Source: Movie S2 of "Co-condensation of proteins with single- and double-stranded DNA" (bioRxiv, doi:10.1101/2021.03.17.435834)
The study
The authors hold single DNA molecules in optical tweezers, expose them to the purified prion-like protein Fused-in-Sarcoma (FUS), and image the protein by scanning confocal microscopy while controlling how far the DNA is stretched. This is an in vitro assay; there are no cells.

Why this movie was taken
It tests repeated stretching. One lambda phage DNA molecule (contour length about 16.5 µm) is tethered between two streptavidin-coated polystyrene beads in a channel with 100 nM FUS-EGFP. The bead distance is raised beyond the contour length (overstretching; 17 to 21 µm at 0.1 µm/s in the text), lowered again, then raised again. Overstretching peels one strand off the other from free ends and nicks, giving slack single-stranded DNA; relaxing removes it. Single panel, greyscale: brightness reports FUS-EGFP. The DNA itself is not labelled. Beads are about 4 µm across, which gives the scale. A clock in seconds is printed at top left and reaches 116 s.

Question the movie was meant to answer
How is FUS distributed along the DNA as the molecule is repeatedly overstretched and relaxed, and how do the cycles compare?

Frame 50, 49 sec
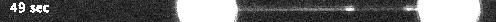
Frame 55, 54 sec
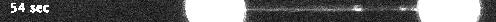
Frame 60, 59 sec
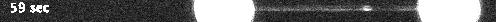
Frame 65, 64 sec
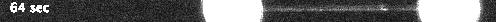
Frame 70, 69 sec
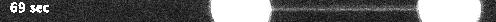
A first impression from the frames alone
Both forks stay open while the coat shortens, so the coat may work as a strain gauge showing how far tension falls before re-pairing. Seen: from about 45 to 50 s the bead returns, neither punctum marks re-pairing, and the FUS-coated stretch shortens by about 2% (perhaps slightly more). It then holds roughly constant until about 61 s, while the outer fork appears to close first. Established: duplex has a stretch modulus near 1000 pN, so about 2% elastic shortening corresponds to a fall of very roughly 20 pN. Inference: the strands stayed apart well below the peeling force, then re-paired one fork at a time. FUS cohesion in the slack strand is one possible brake; slow re-annealing of bare DNA is another. The notes report hysteresis in distance but did not use the coat as an internal force readout.

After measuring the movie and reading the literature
DNA coat shortens too easily to gauge tension
When a single over-stretched, FUS-coated DNA molecule is let back in, its coated double-stranded part shortens by about 3.6% before the separated strands visibly re-pair at the inner fork, but the trapped bead shows only a small fall in tension, so most of that shortening cannot be simple elastic recoil.

What cannot be tested comes first: the trap force for this run is not published, there is no relaxation without FUS, and this is one relaxation of one molecule.

Overstretching peels one DNA strand from nicks and ends; FUS gathers on the slack strand as a bright punctum at each fork. The first reader saw the coated duplex between moving bead and inner punctum shorten as the bead returned, with the forks still open, and proposed it as a spring scale showing a fall of about 20 pN.

The observation holds. The coat goes from 126.2±0.3 px to 123.6±0.4 and then 121.7, a loss of 3.6%. I first thought this was the tail of a slow creep, because a straight line through the preceding hold has the same slope. That failed: the creep stalls in the last four seconds of the hold, shortening restarts with the bead, and three position estimators agree. Punctum intensity is flat meanwhile. The outer fork is less certain: light between it and the bead rises, starting in the hold.

The force reading does not hold. The stationary trapped bead is pulled in proportion to tension. Relative to its travel between plateau and low hold, it has moved -1 to 2% at frames 47-50 (upper limits 6-8%; 10% for the edge at 49-50), 15-23% at 51-54 and 37-39% at 59-62: very roughly 1-2, 7 and 15 pN. A 20 pN fall needs at least 31%; elastic loss of 3.6% needs about 30 pN. So tension does fall before re-pairing is complete, later and less than claimed, and the coat is several times too soft for a B-DNA spring.

The likeliest reason, inferred, is that the coat is not all B-form. When the nick gap opens it measures about 15 µm for some 80% of the tether, longer than B-DNA should. S-form or internally melted stretches shorten quickly at nearly constant force, whereas peeled strands return slowly. That two-speed behaviour is established without protein.

Against my account: the coat and the single-stranded gap shrink in similar proportion, as a plain elastic fall would give; bead shifts are only 0.1-0.3 px; the left bead gives a smaller shift; coat brightness cannot confirm the density change; hidden end peeling is not excluded.

Figure 2A plots this run, without force or coat length; Figures 1, 3, 4, 5 and S3 show no relaxation from overstretching. Peel hysteresis is known in bare DNA, so FUS as a brake stays untested. What remains new is small: seeing the coated duplex yield before the inner fork, in 1 of 1 relaxation.

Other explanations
1. First reader's elastic gauge, about 20 pN at 45-50 s (about 15%). For: shortening begins with the return, forks look static, strain matches in coat and gap. Against: 20 pN needs at least 31% of the bead excursion; seen at 47-50, at most 8% (10% for 49-50 by edge), and 15-23% at 51-54. The gauge does register the known low-tension hold. Weak point: it rests on sub-pixel (0.1-0.3 px) bead shifts, and the left bead shows a smaller shift (about 0.1 px).
2. Continued creep or condensate lag (about 15%). For: same average rate as the hold. Against: creep stalls at 43-46 and shortening restarts; intensity flat.
3. Early re-pairing of the outer fragment under bead glow (about 40% as a contributor, not exclusive): signal rise in a check. Against: the rise starts during the hold; no such rise in the second hold (173 vs 174).
4. FUS cohesion as brake: cannot tell, no control.
5. Bead-glow error: unlikely; bead widths are stable after about frame 20, and three estimators agree.

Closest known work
PMC4081069 (opened at passages), nearest: 64 bp AT duplex peels at about 62 pN and re-forms at about 24 pN without protein; doubly sealed DNA can relax without hysteresis. Same: strands stay apart below peeling force. Differs: short oligo, no imaging, no FUS.
PMC11724298 (opened at passages): peeled polymeric DNA re-anneals slowly with strong hysteresis; B-to-S is fast and near equilibrium. Same two-speed behaviour that I infer; differs: no imaged forks, no FUS.
PMC6187538 (opened at passages): lambda DNA hysteresis depends on salt.
Source preprint (opened): same run, no force readout.
PMC3082884, PMC2938222: tried, not available.
Left as new: only seeing, in one FUS-coated molecule, that duplex length yields before the inner fork closes.

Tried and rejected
My first reading, that the shortening is just continued hold creep, was tested and failed. Left-bead residual as gauge: about 0.1 px, smaller than the right bead. Bead separation against a linear ramp: 0.5 of about 1.65 px at 59-64, but the reference frame is at ramp onset and zero was set on frames 48-50, so it cannot test 45-50 s. Coat brightness as strain measure: too noisy. Hidden re-annealed strip right of the inner punctum: not seen. Nick-closing position: too noisy to compare with opening. Absolute force depends on assumed plateau and bead size, so fractions are preferred.

